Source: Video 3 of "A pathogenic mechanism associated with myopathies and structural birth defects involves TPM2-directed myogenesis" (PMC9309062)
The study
TPM2 encodes a skeletal muscle tropomyosin, an actin-binding protein. The authors express human TPM2 variants found in patients with muscle disorders in Drosophila embryos, mouse C2C12 cells and zebrafish, and examine muscle development and function.

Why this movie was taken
It is part of the live imaging of the longitudinal oblique 1 (LO1) myotube in Drosophila embryos, from about stage 12 to 15. GFP-tagged TPM2, wild type or the E122K variant, is expressed with slou.Gal4 in a subset of muscle precursors; GFP is shown in grey. The legend says LO1 myotubes are pseudocolored blue (wild type) or red (E122K). The frames also contain a green pseudocolored cell that the legend does not explain, and blue, green and red appear in one field, so how genotypes map onto the field is unsure. Confocal time-lapse, scanned every 2 min. The printed clock (probably h:min) reads 4:10 in the first usable frame and 4:30 in the last. The length of the white scale bar is not stated for the movie.

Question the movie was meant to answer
How do the shape and the ends of LO1 myotubes change over time with E122K compared with wild-type TPM2?

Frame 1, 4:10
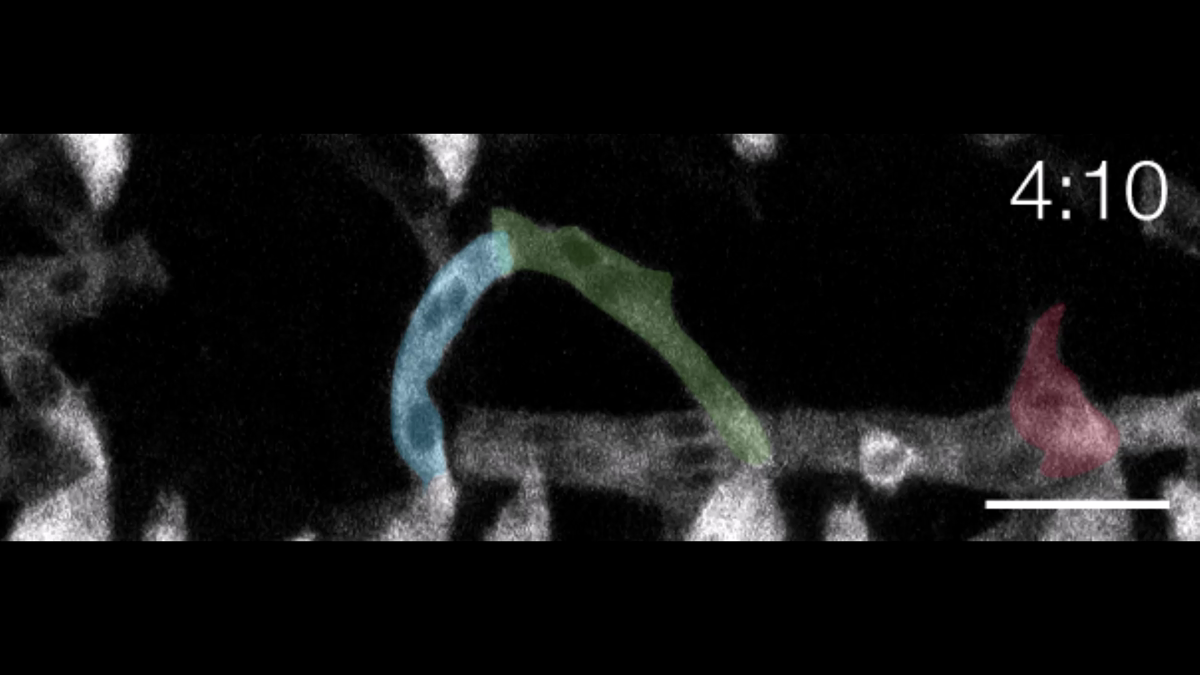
LO1 is a body-wall muscle built from one founder cell per hemisegment. In normal embryos the founder elongates from both ends, its dorsal leading edge turns at a choice point toward an attachment site at the anterior of the segment, and it crosses the segment before myoblasts fuse with it (PMC11417883). Tropomyosin modulates how much actin accumulates at that leading edge, so the experiment asks whether E122K TPM2 disturbs shaping and targeting.

The three marked cells probably are LO1 in three neighbouring segments of one embryo: their ventral ends stand one muscle-pattern repeat apart, each beside the same kind of bright ventral muscle. The middle cell has the oblique posterior-to-anterior course of the wild-type LO1s in the companion movies. The arched first cell instead leans its dorsal end backward and meets the middle cell's anterior tip, as if it had reached its neighbour's attachment site. The third is compact, with a broad base and one process, and has not crossed its segment, though part could lie outside the focal plane.

GFP-TPM2 is spread through the cytoplasm without visible striations, so these cells are still building their form. It is sparse in two or three dark ovals of the arched myotube, probably nuclei, suggesting fusion has begun. If this is one embryo, all three probably carry the same transgene, and the marking does not separate genotypes.

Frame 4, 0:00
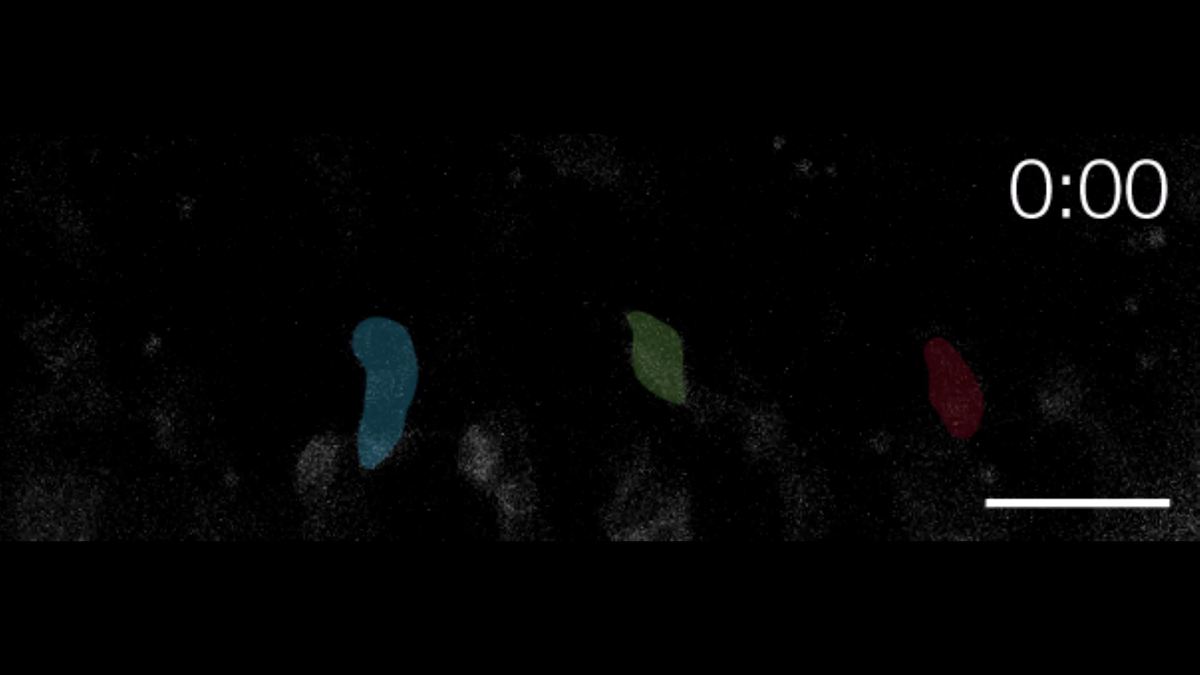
The clock resets to 0:00, so this is the start of development, with the LO1 precursors still compact, and not a collapse of the 4:10 cells. GFP-TPM2 is barely above background in all the marked cells, probably because slou.Gal4 has only recently begun driving it and little protein has accumulated. With so little signal, nuclei can't be resolved, so fusion can't be judged, and the cell edges are only as reliable as the drawn outlines.

If these are the same three cells, the spindle-like middle cell and the compact third cell begin at similar lengths. By 4:10 the middle cell has lengthened more than threefold and the third less than twofold. Their difference therefore arises mainly during elongation, perhaps through weaker actin-driven extension of the ends. The first cell is already longer and bent, and also less than doubles by 4:10, so limited growth alone does not identify E122K.

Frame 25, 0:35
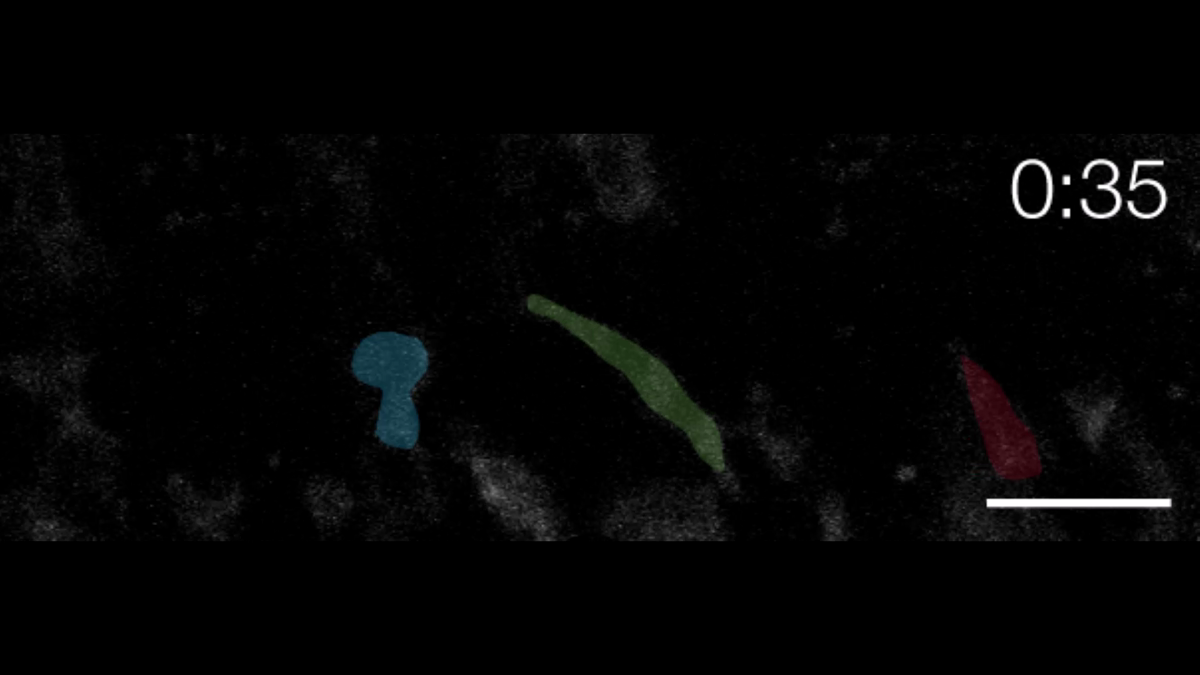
The middle cell is elongating into a polarized myotube, while its two neighbours have not yet committed to a stable axis. It more than doubles in length in 35 min, growing quickly in the first 5 min and then at an uneven but sustained pace. Both ends advance, and the dorsal end, nearest the first cell, travels farther and narrows to a thin tip. It heads for the front of its segment, the normal course for LO1 (PMC11417883), as expected if actin-driven protrusion is guided there.

The first cell shortens within 5 min, then cycles through triangular, L-shaped and dumbbell forms without net lengthening. Its dorsal end points a lobe toward the front of the segment at 0:20 and again at 0:30, the correct side for LO1, but each time the lobe is withdrawn. Protrusion therefore starts in the right direction and is not stabilized, though the dim GFP-TPM2 makes the outline uncertain. The third cell stays compact until 0:25, then tapers and lengthens by 0:35, suggesting delayed rather than absent elongation.

The first cell's initial length was transient, so using it as a baseline earlier understated its later growth. Genotype remains unassigned, and fusion still can't be judged.

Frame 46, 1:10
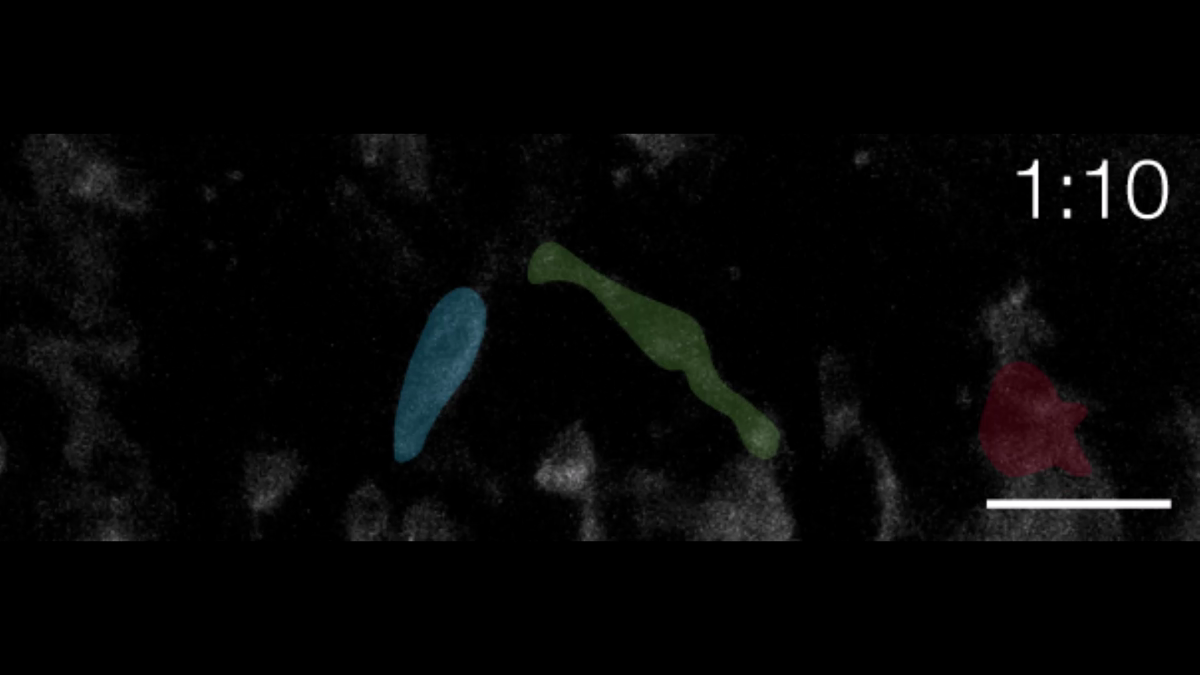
The first cell now commits its dorsal end to the wrong side. The forward-pointing lobe is still present at 0:40, but at 0:45 a spike forms on the opposite corner, and from then on that end leans back toward the middle cell. Normal LO1 tips choose one of two directions and go to the front of the segment (PMC11417883), so this may be the moment guidance fails. The cell lengthens by more than half between 0:35 and 0:50, then mostly holds that length, with a broad, forked ventral foot. At 1:10 only a taper is drawn, but faint signal remains where the foot was.

The middle cell slows, gaining only about a fifth in length, and its thin leading tip becomes blunt and at times flared. From 0:50 it and the first cell each show two weak GFP-TPM2-poor areas, possibly nuclei, which would mean that fusion has begun, but the signal is still dim.

The third cell's axis cannot be followed here. Its drawn taper disappears and the outline rounds up by 0:50, yet a dim process with a nucleus-like dark centre lies just dorsal to it, linked to a bright neighbour, until 1:05. Either the taper persists undrawn or that neighbour is crossing over it, so neither collapse nor renewed growth is established.

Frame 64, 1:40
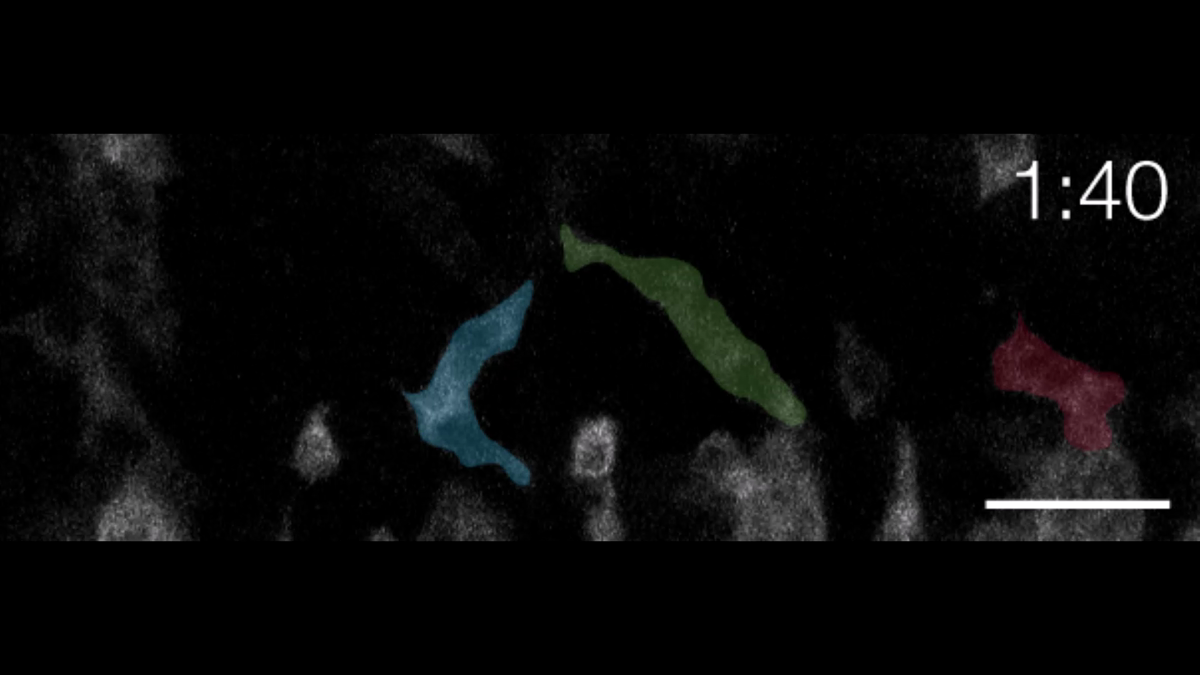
The first cell now takes a bent course: its dorsal end keeps leaning toward the middle cell while its ventral end holds a process at an angle to the body, on the side away from it. Faint signal continues beyond the drawn edge at both 1:10 and 1:20, so this process probably grew from the earlier foot and persisted rather than retracting and re-forming. Compared with 1:05 the cell gains only about a tenth in length, so the arch arises more from bending than from growth. Two GFP-TPM2-poor areas with a brighter band between them are clear by 1:15 and are probably nuclei. The small spike on the outer bend at 1:40 is too brief to interpret.

The middle cell gains no clear length, and its slight shift is shared by some neighbours, suggesting tissue movement. Its midbody swelling spreads along the shaft, probably redistributing cytoplasm; fusion remains unproven.

The third cell has an oblique axis from 1:15, but its angular, lobed ends still change without much sustained lengthening. The dim branched cell dorsal to it rounds up, brightens and crawls away between 1:15 and 1:40. It may be a passing neighbour or a piece shed by the third cell; in the companion K49Del movie a motile cell was reported to pinch off the mutant LO1.

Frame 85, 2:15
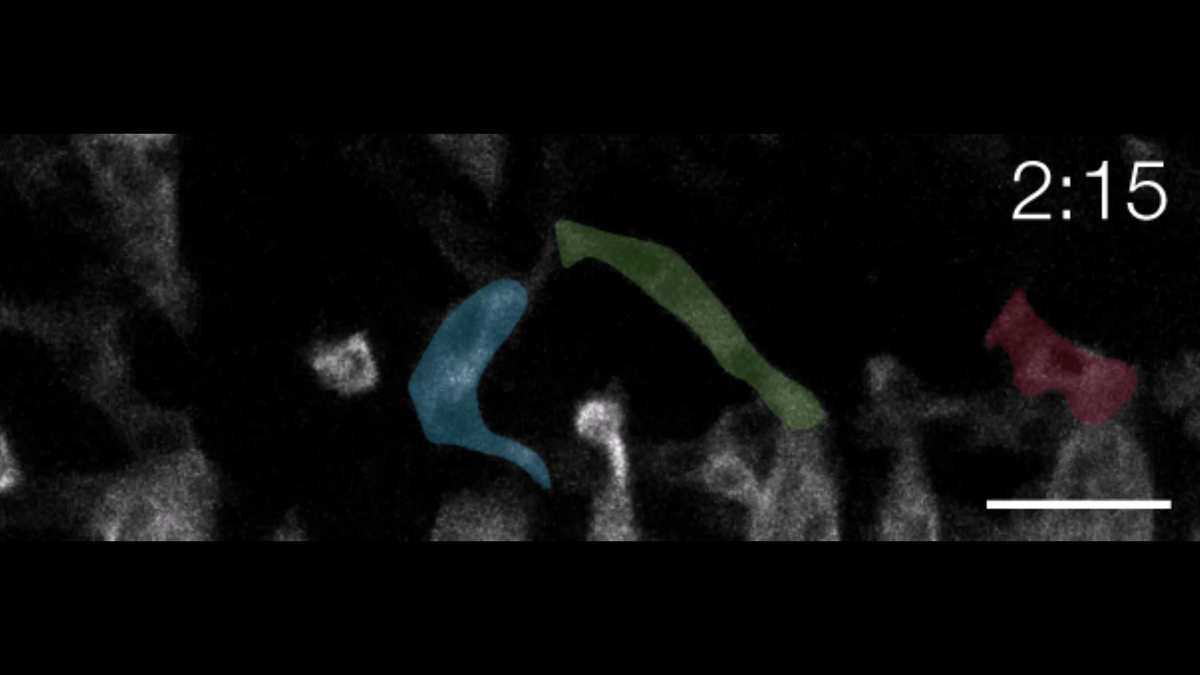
The first cell is now consolidating its arch rather than lengthening, and its dorsal end is reaching the middle cell. Its outer-bend spikes disappear by 1:50 and the contour smooths, as if lateral protrusion is being suppressed while the ventral process is kept. From 1:55 a thin GFP-TPM2 strand spans the gap to the middle cell, and it is much stronger at 2:10, so contact probably begins here even where the end is drawn blunt. The two GFP-TPM2-poor areas, separated by a brighter band of cytoplasm, deepen and persist, supporting the reading that this cell has fused with at least one myoblast, although no fusion event is visible.

The middle cell holds its axis with only a slight, fluctuating gain in length. Its flared tip near the first cell stays almost in place, perhaps because adhesion there is stabilizing. It too has two lasting nucleus-like areas, one toward each end.

The third cell keeps remodelling without sustained growth: its lower lobe is gone by 1:45, a thin spike appears at 2:05 and is gone by 2:15, and a broad end returns. Protrusion is therefore active but not converted into extension. Its dark centre might be a single nucleus.

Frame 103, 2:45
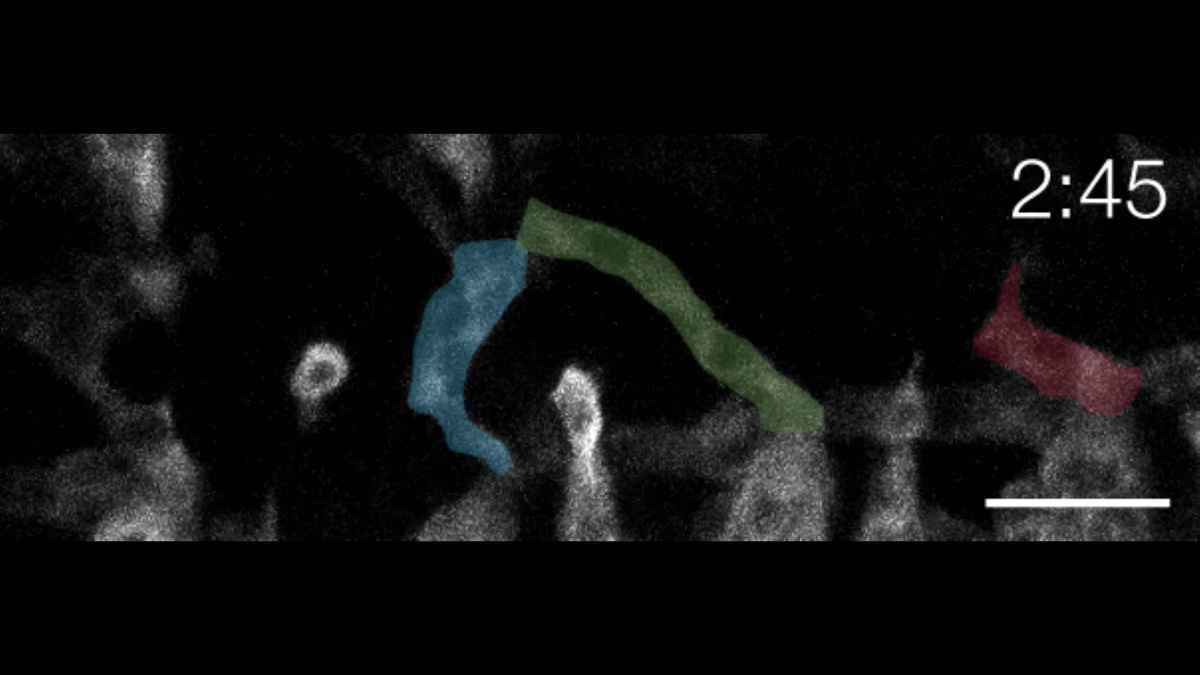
The first cell's dorsal end has now joined the front tip of the middle cell, which puts it at its neighbour's attachment site rather than at one in front of its own segment. From 2:20 the first cell extends a lobe toward its neighbour, while the middle cell's flared tip sends a prong back, and GFP-TPM2 signal is continuous between them from then on. The boundary can't be resolved, so overlap alone doesn't prove membrane contact, and no tendon cell is visible. In other embryos, LO1 tips lacking the FGF receptor often reach the wrong tendon and then wander on to others (PMC11417883).

The middle cell gains about a tenth in length, mostly at this end, so calling that tip stabilized by adhesion was premature. It has clear nucleus-like ovals near each end, so both joined cells are probably multinucleate. The first cell reshapes its arch without clear net growth. The bright unmarked cell inside the arch briefly points a filament toward it but does not join.

The third cell straightens into a short bar, lengthening slightly. Its spike shrinks, then re-forms at the same corner, with faint signal there at 2:30 when none is outlined. This suggests one recurrent protrusion site, still not converted into sustained elongation.

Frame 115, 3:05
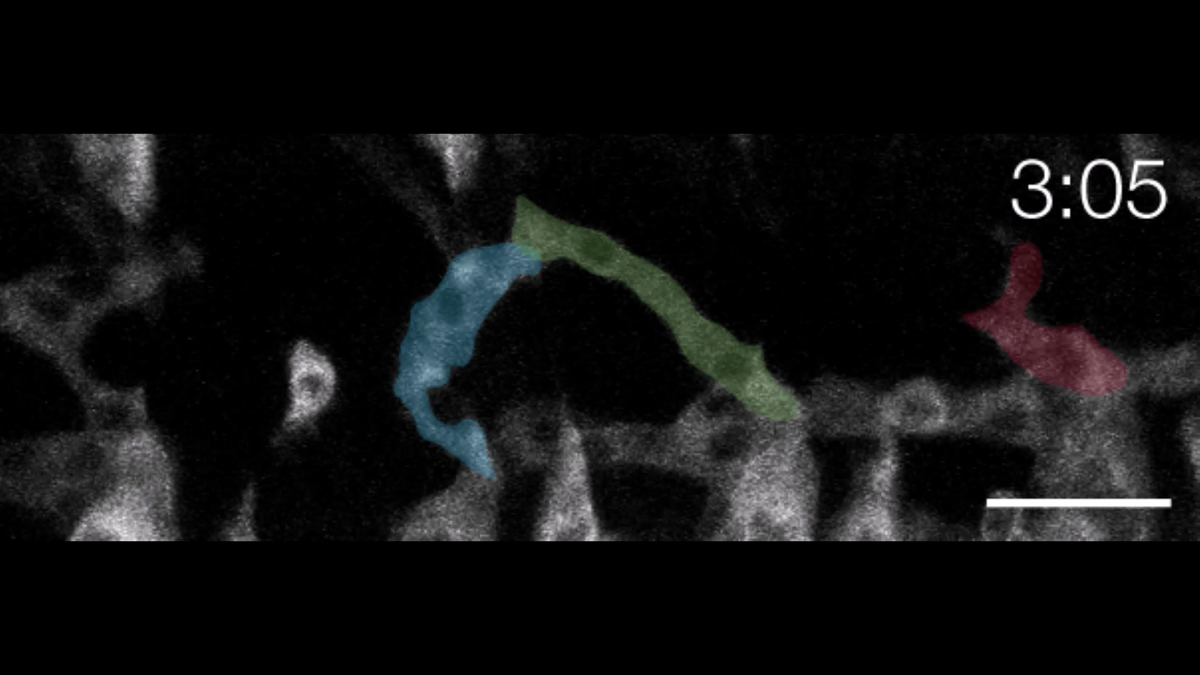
The first and middle cells keep their meeting point while reworking the rest of their shape, so the system is refining form more than growing. The middle cell's prong is drawn withdrawn at 2:55 and shorter at 3:00, but signal stays continuous across the junction, so contact persists.

The first cell sharpens its far, ventral tip by 2:50 and holds it beside an unmarked cell. The notch drawn in its bend at 3:00 to 3:05 is not a loss of cytoplasm: a GFP-TPM2-poor disc with a faint rim fills it. This is probably the ventral nucleus bulging from the inner side of the bend and left outside the outline. The middle cell's length barely changes, and its two nucleus-like ovals stay far apart along the shaft, one dorsal and one near the ventral end. The bright cell inside the arch withdraws or leaves focus without visible fusion.

The third cell's recurrent spike thickens into a club-ended process by 2:55 and persists. Protrusion is now being stabilized there, but at an angle to a body that hardly lengthens.

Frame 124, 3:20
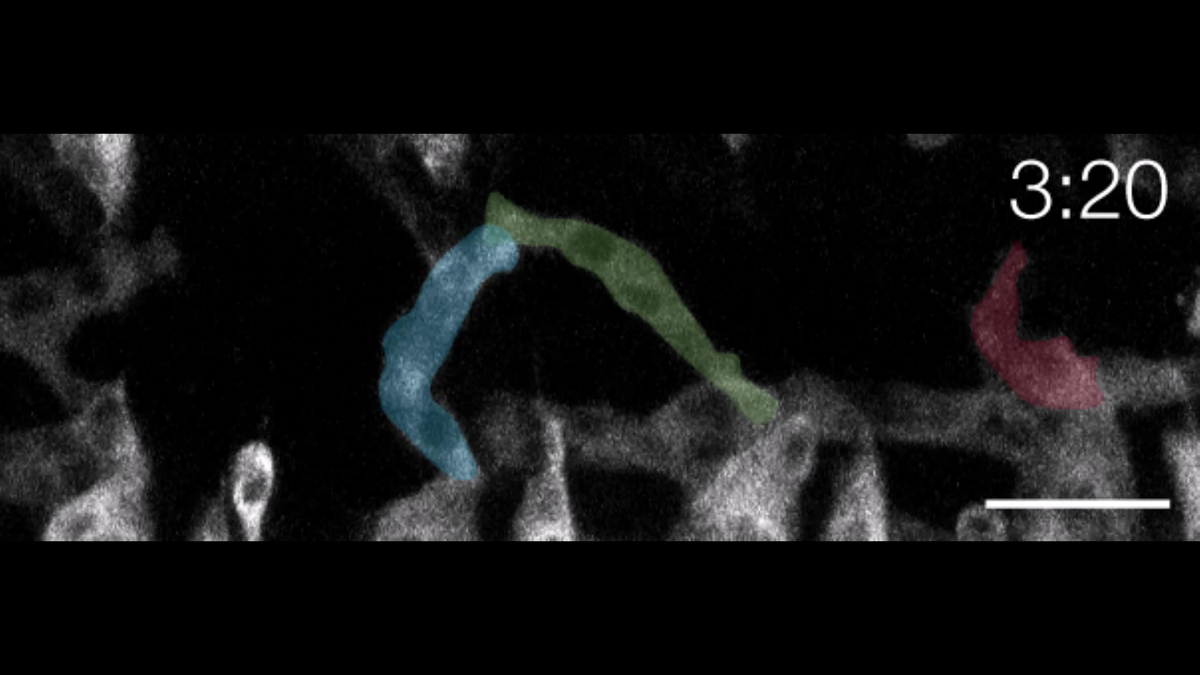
The first and middle myotubes are rearranging their contents while their shared meeting point holds. The first cell keeps its drawn notch through 3:10, when the GFP-TPM2-poor disc inside it is at its clearest, and by 3:15 the outline takes in this same area as a thick ventral arm. The arm therefore did not refill; a probable nucleus settled into it.

In the middle cell, the oval near the far, ventral end appears to travel steadily toward mid-shaft, while that end narrows to a neck with a small foot. If it is the same nucleus, it is moving independently of the tip; in LO1, nuclei are known to associate with the growing leading edge, and in Drosophila myotubes microtubule networks reposition them (PMC11417883).

The third cell loses its side point between 3:15 and 3:20 and merges its oblique process into a tapered crescent. That process gains no height, and its tip now stands slightly lower over the neighbouring muscle than at 3:05. The free unmarked cell migrates away behind a leading process without fusing.

